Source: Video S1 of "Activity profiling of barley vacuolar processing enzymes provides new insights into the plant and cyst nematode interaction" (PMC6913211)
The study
The authors examine vacuolar processing enzymes (plant proteases also called legumains) in barley infected by the cereal cyst nematode Heterodera filipjevi. Because these enzymes can take part in making cyclotides (cyclic plant peptides), they also test the cyclotide kalata B1 on free, pre-parasitic second-stage juveniles. Juvenile cyst nematodes carry a stylet, which they use to damage root cell walls during invasion.

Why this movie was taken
It belongs to a set comparing juvenile behaviour in barley root extract (this movie), kalata B1 and sterile water. Freshly hatched juveniles came from cysts collected in Turkish wheat fields. Here a juvenile is in a water drop with extract of fresh barley roots (200 mg homogenised in 1 mL water, then centrifuged), after 5 min exposure at room temperature. Single panel, transmitted light microscopy, no fluorescent marker; part of one juvenile's body is in view. No clock or scale bar is visible in the supplied frames; frame interval and playback speed are not stated.

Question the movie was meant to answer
How does a pre-parasitic juvenile behave when exposed to barley root extract?

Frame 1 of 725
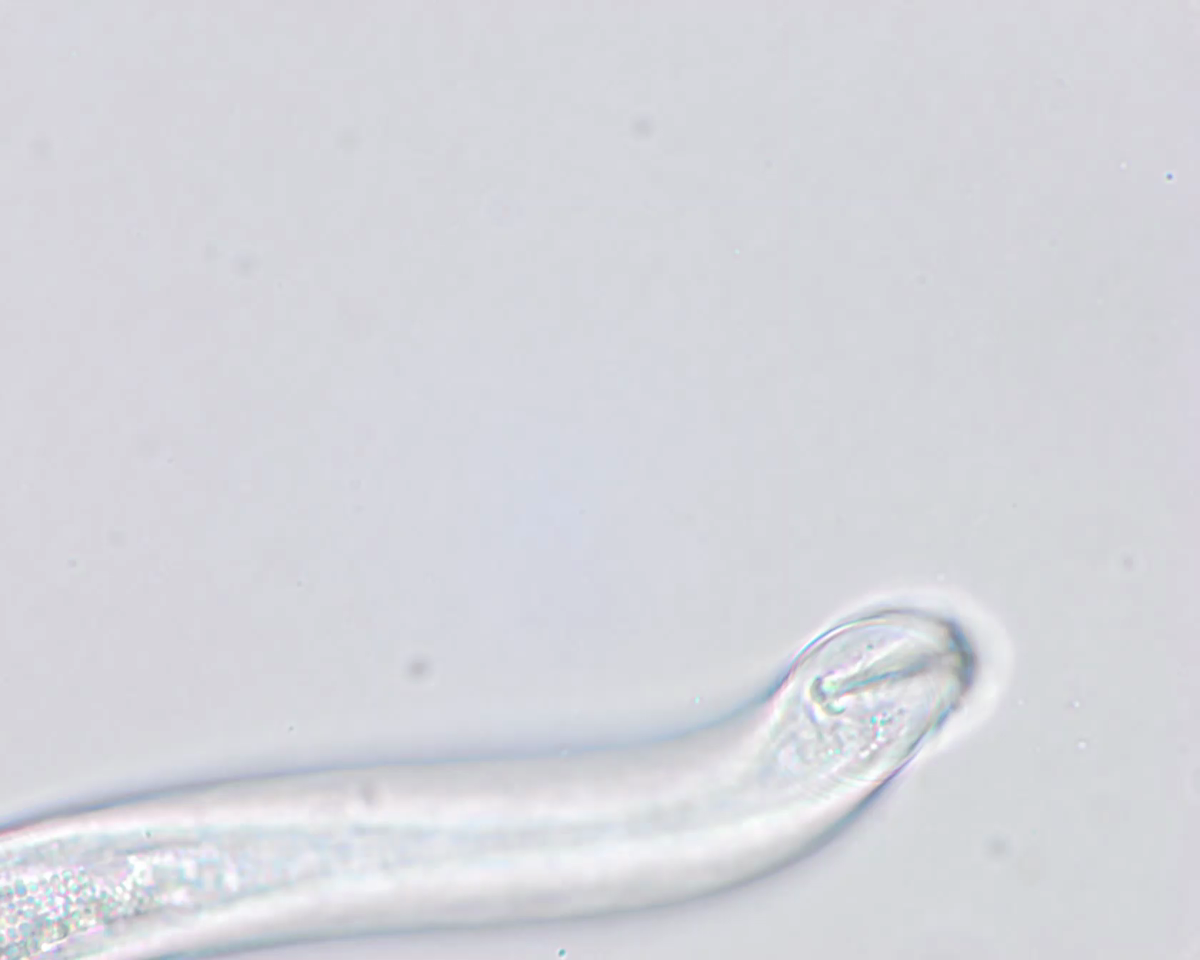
This is the front end of a non-feeding second-stage juvenile of *Heterodera filipjevi*, which must find and enter a root on the reserves it hatched with. Its main invasion tool is the stylet, a hollow, hardened spear with basal knobs. In plant-parasitic nematodes generally, protractor muscles anchored to those knobs push the stylet out through the mouth, and it springs back when they relax. Behind it, the pharynx has a pumping median bulb and gland cells that deliver secretions, including wall-degrading enzymes. Body-wall muscles bend the animal against its pressurised, elastic cuticle. Host chemicals sensed by head organs (the amphids) can trigger probing and secretion before root contact; the experiment asks whether soluble barley root compounds do this.

After five minutes in extract, the juvenile is intact, with a smooth cuticle and no visible shrinkage or leakage. Its stylet lies inside the head with the knobs sharply resolved. The lips ahead are blurred into a dark arc, so a tip just beyond the mouth could not be seen and the phase of the stylet is uncertain. The neck curves, and the knobs, lips and neck lie at different focal depths, so the animal probably bends out of the focal plane. Granules farther back are probably lipid-rich intestinal stores. One frame cannot distinguish active bending from a resting posture, or show whether the stylet is thrusting.

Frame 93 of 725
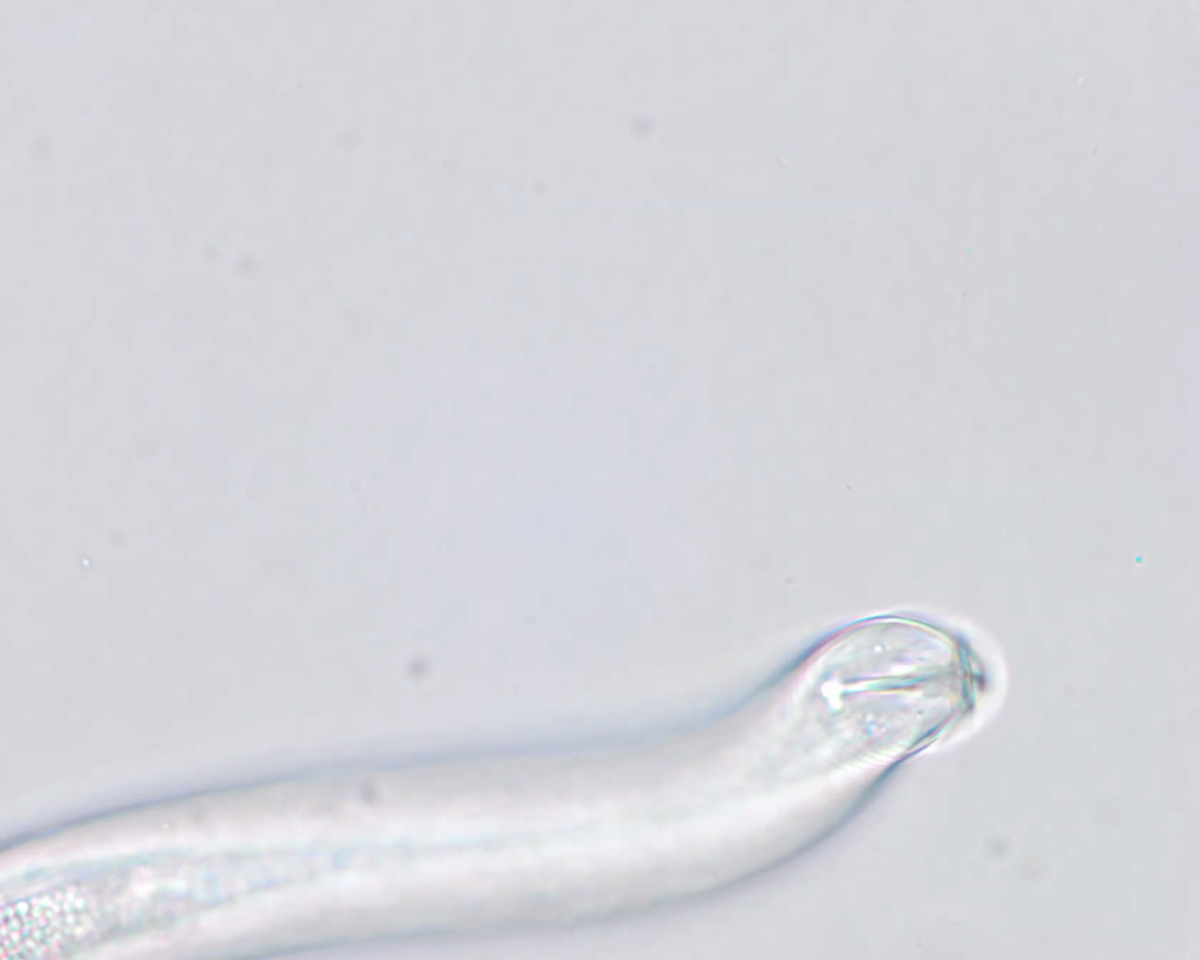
The juvenile is already driving its stylet rhythmically. The knobs slide forward by roughly a tenth of their distance from the lips and return, about once every 12 frames, making some eight strokes in this interval while the head outline stays nearly still. A rigid spear moving to and fro inside a steady head is what repeated protractor contraction followed by recoil would produce. In another cyst nematode, *Globodera pallida*, serotonin drives rhythmic stylet thrusting and juveniles need it to enter roots (PMC7556481). Whether serotonin acts here is a guess. Early on the lips are out of focus, so the tip cannot be followed, though knob movement is clear. The dark point later at the lips combines the hardened lip framework with, at times, perhaps the tip.

Meanwhile the head slowly turns, by roughly 8 degrees, while the rest of the visible body moves little. Contraction of neck muscles on one side would produce this and would help the juvenile sample its surroundings; slow passive relaxation of the neck remains possible. The juvenile in root extract is therefore already probing, without root contact and with no obvious secretion.

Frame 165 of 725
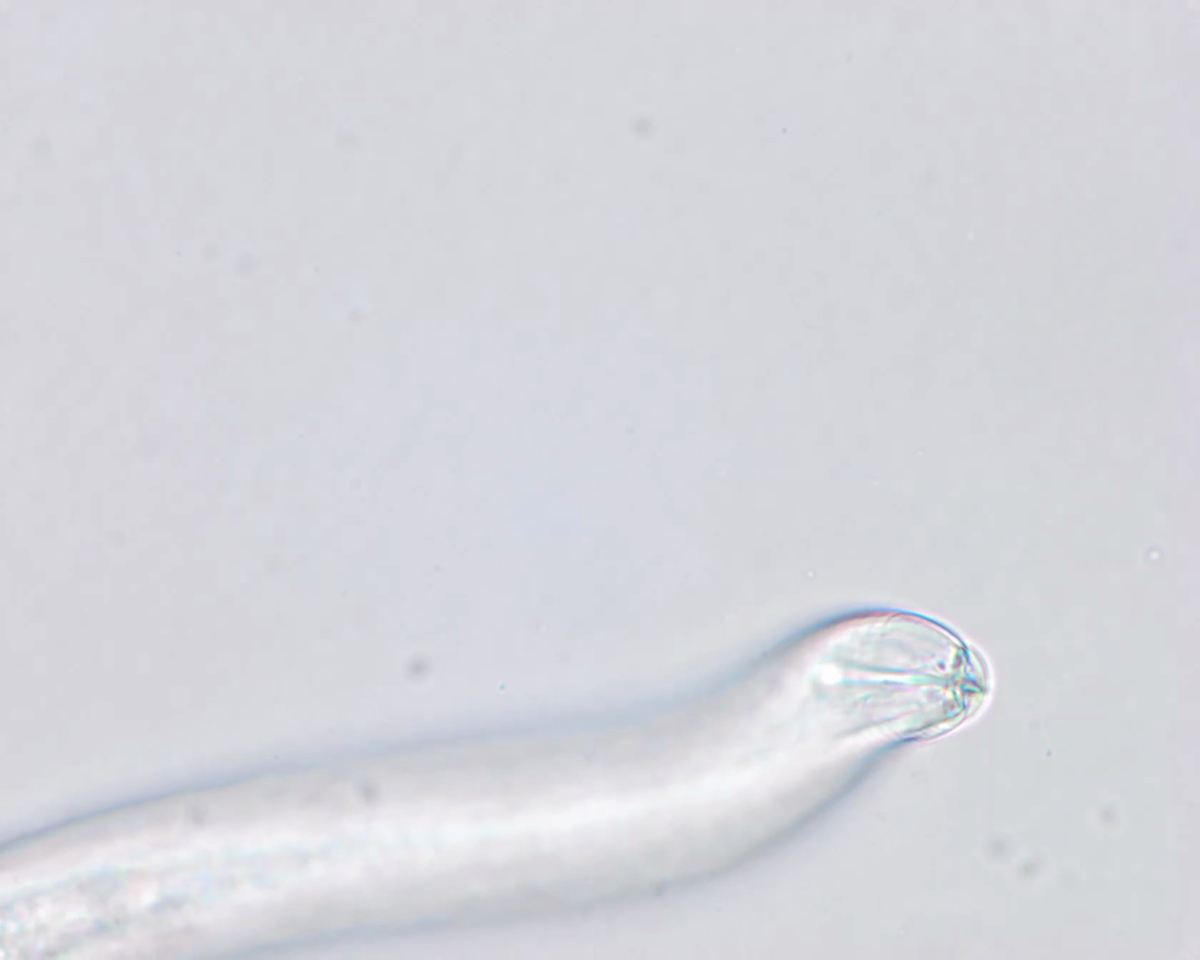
The juvenile keeps thrusting its stylet at the same steady pace, with about six more strokes, while its head turns slowly in the same direction. As the lips come into focus, the tip can be seen to break the rounded lip outline briefly each time the knobs are forward, then disappear as they slide back. Knob advance and tip exposure together show the whole spear moving, so refocusing cannot explain it. The stroke is about a tenth of the knob-to-lip distance, so the juvenile is probing shallowly in open fluid with nothing to strike.

The stylet's axis swings by several more degrees with the head, mostly in the first half of the interval, and the neck keeps its bend. A slow one-directional turn fits a gradual change in muscle tone on one side of the neck; it does not look like rhythmic side-to-side searching, and passive relaxation remains possible. The regular stylet rhythm beside this slow turn suggests that protractors and body wall are driven separately. The dark struts now converging on the mouth are the hardened lip framework, which braces the head and guides the stylet. No secretion is visible at the mouth.

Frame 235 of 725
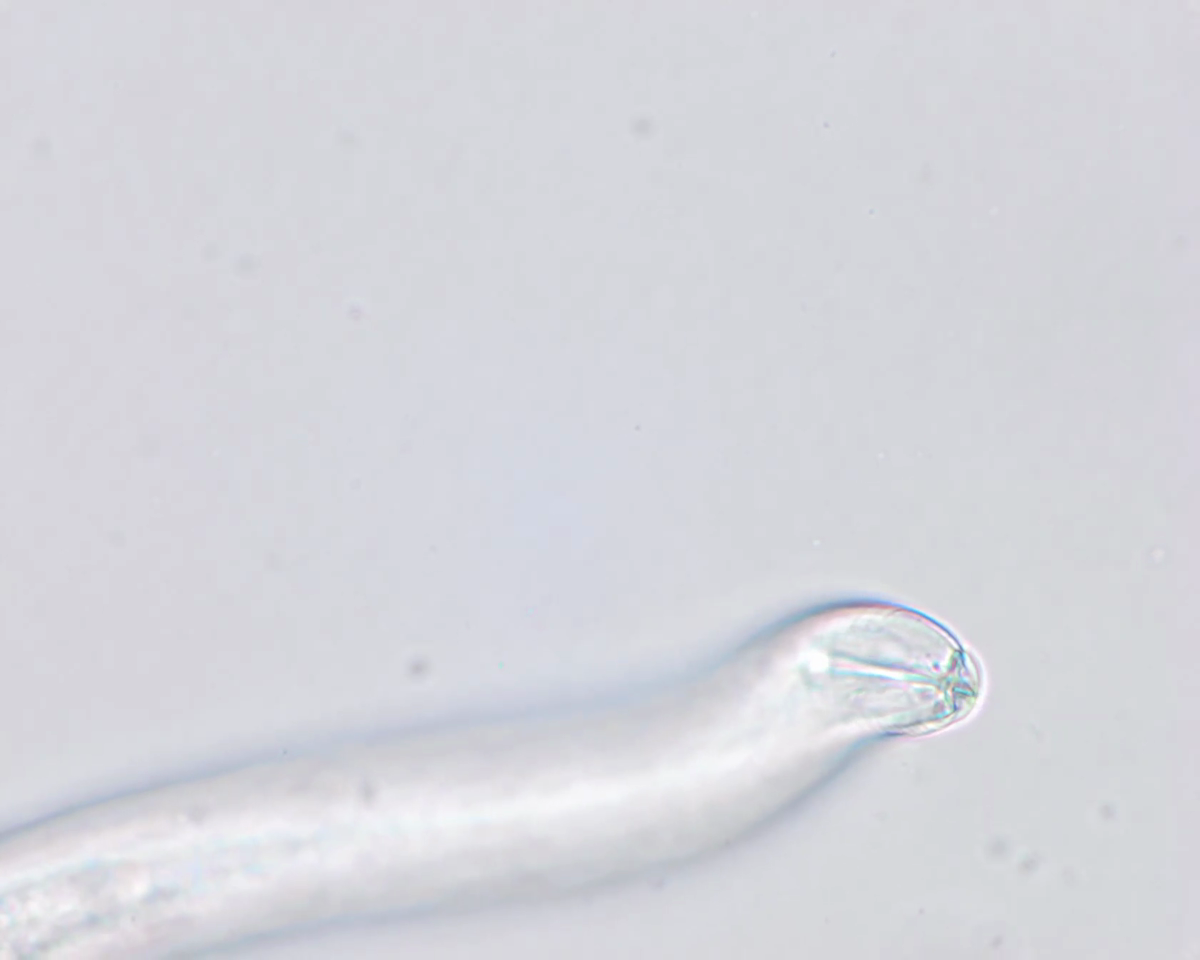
The juvenile continues its rhythmic stylet thrusting without a break, making six clear strokes about 12 frames apart. In each one the knobs move forward by roughly a tenth of their distance from the lips, a fine tip pokes through the mouth, and both withdraw within a few frames. Such even spacing fits a motor circuit driving the protractors rhythmically. By the end of the interval the stylet is back inside, in the retracted part of its cycle. No secretion is apparent.

More of the body now takes part in the slow movement. The head turns a few more degrees in the same direction, and the neck and trunk behind it shift sideways about three to four times as far as suspended specks nearby, so most of this is the animal's own motion. The change builds gradually, without a jerk or reversal. A slow shift in body-wall muscle tone spreading beyond the neck could produce it, but so could passive settling or a pull from the part of the body out of view. It is not an undulating wave that would drive locomotion. This one animal cannot show whether root extract causes the thrusting.

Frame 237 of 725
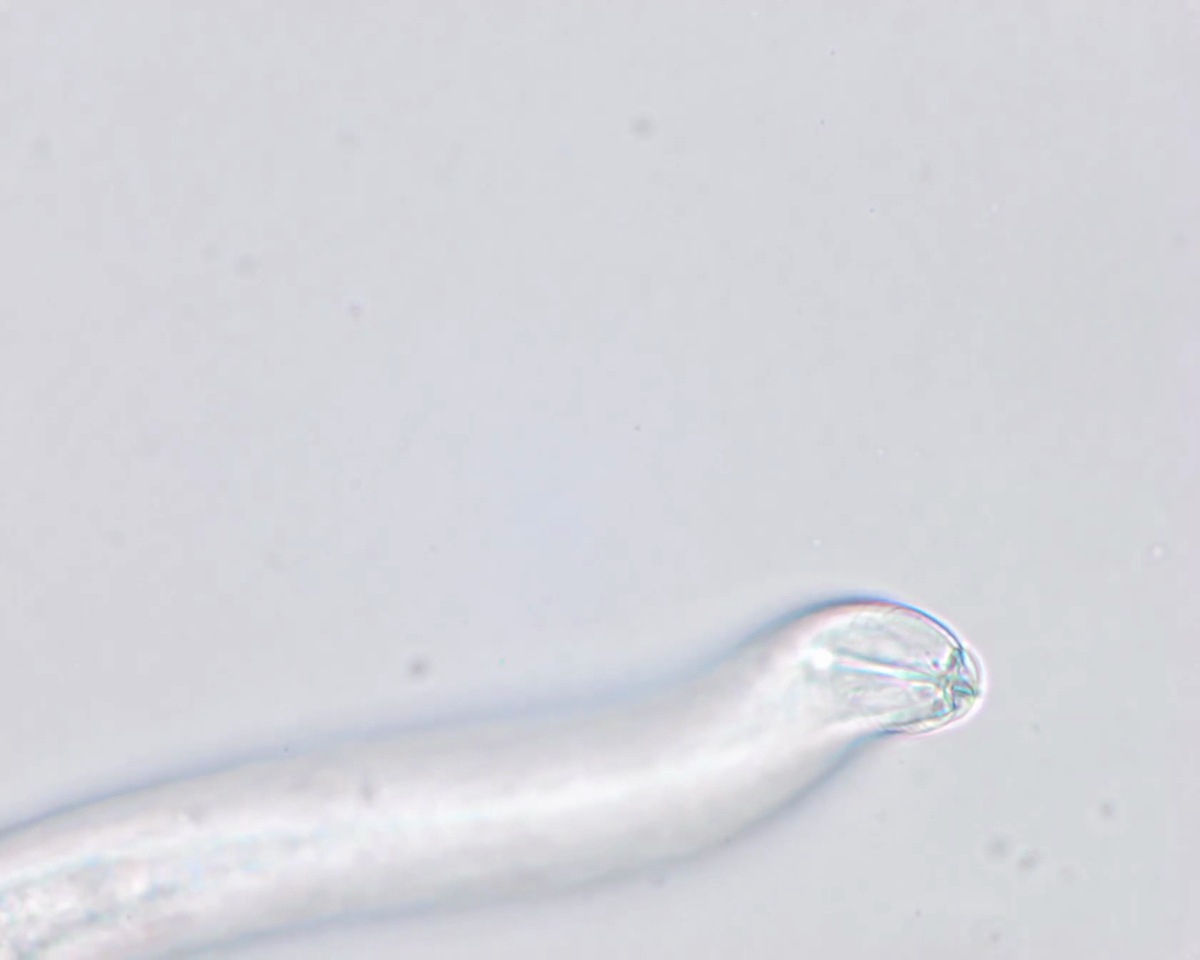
The juvenile is probably starting another stylet stroke while otherwise holding its posture. The knobs move a few percent of their distance toward the lips, while the neck keeps its bend and the lips and trunk stay nearly in place. The advance is about half a usual stroke and comes when the next one is due in the roughly 12-frame rhythm, so early protractor contraction is the best reading, although so small a step alone could include a trace of head tilt or refocusing. No tip clearly stands beyond the lips yet, and no secretion is visible at the mouth.

The interval is too short to show whether the slow head turn has stopped; there is no sudden body-wall contraction.

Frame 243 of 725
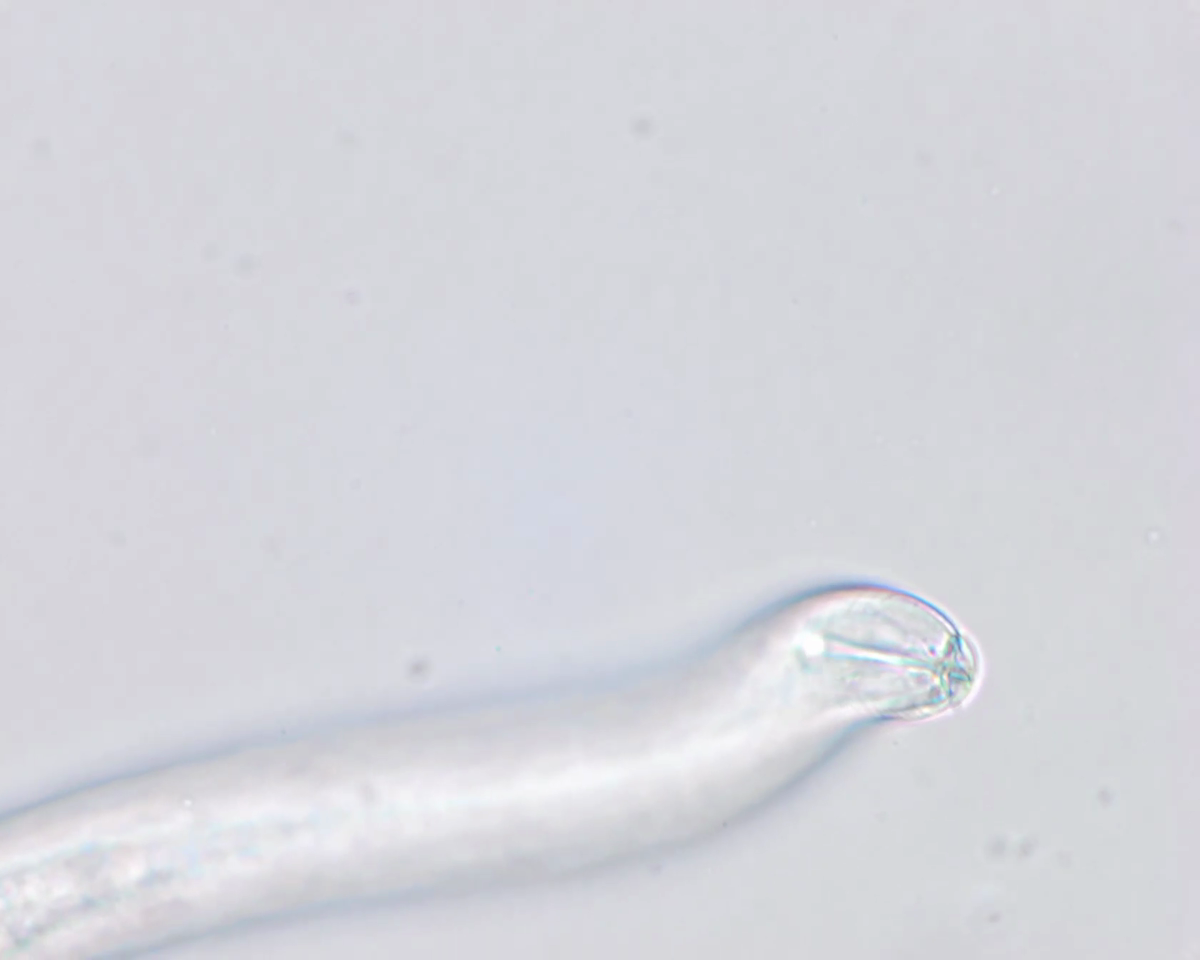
The juvenile finishes a stylet stroke while the whole visible animal is carried sideways. The knobs, partly advanced at the start, have slid back and lie well behind the lips by the end. Only about four distinct images cover each stroke cycle, so the moment of greatest protrusion probably fell between them. The rhythm therefore seems to continue, though no tip is caught outside the mouth here.

The head, neck and trunk move together by nearly the same amount, and the neck keeps its bend. Suspended specks move the same way and as far, so stage movement or drift of the drop explains the shift better than body-wall contraction. The knobs look larger and the lip struts softer at the end, which fits a small focus change. The movement of the surroundings does not visibly alter the juvenile's posture. No secretion is visible.

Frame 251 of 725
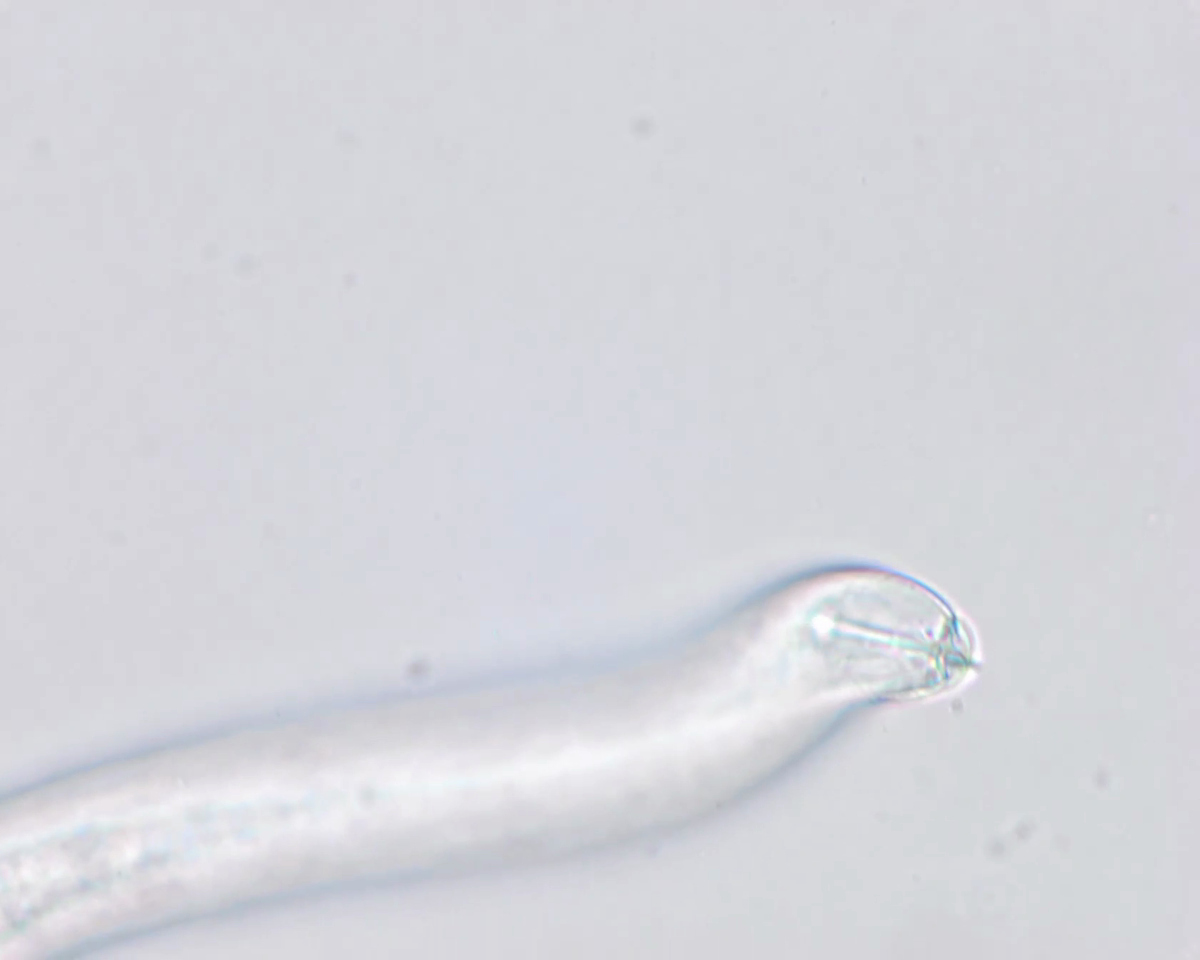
The juvenile pushes its stylet out again, on schedule with the 12-frame rhythm. The knobs move toward the front of the lips, and a dark point projects at the mouth where the outline had been smoothly rounded. These changes together fit the protractors pulling the knobs forward and moving the whole rigid spear until its tip emerges. The advance is about a tenth of the knob-to-lip distance, like the earlier strokes. The image blurs midway and sharpens again, but focus alone would not bring a tip out.

The body does little of its own: it moves sideways about as far as suspended specks and keeps its neck bend, so this is continued drift or stage movement. The stylet rhythm persists through it, so this displacement does not stop the motor program. A tip exposed without any root contact is probing in open fluid. No secretion is identifiable; the speck beside the lips stays fixed as the head moves, so it is probably on the optics.

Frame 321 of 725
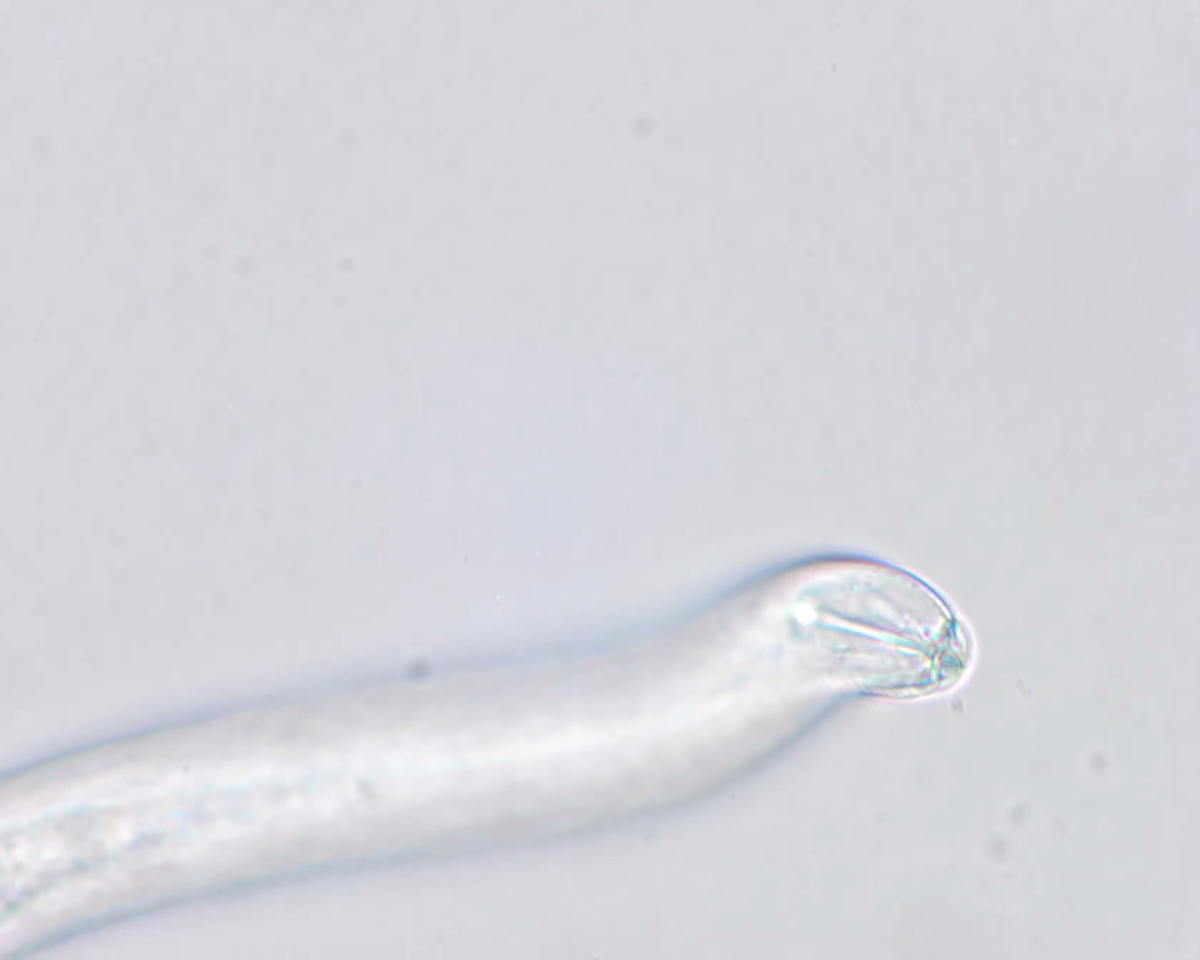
The juvenile keeps up its regular stylet probing. It withdraws the tip exposed at the start, then makes five more strokes, again about 12 frames apart, and ends with the stylet retracted and the lips smoothly rounded. In each stroke the knobs slide forward by roughly a tenth of their distance from the lips as the tip appears, then return as it vanishes. The knobs move relative to the lips, so the stylet travels within the head rather than being carried along. The similar size and spacing of the strokes fit repeated, brief protractor contraction followed by recoil of stretched tissue.

The neck keeps its bend, and the body's slight sideways shift roughly matches that of suspended specks. With posture nearly steady and the stylet still cycling, the thrusting does not depend on head movement. No secretion is visible. Whether root extract prompted the thrusting remains open from this animal alone.

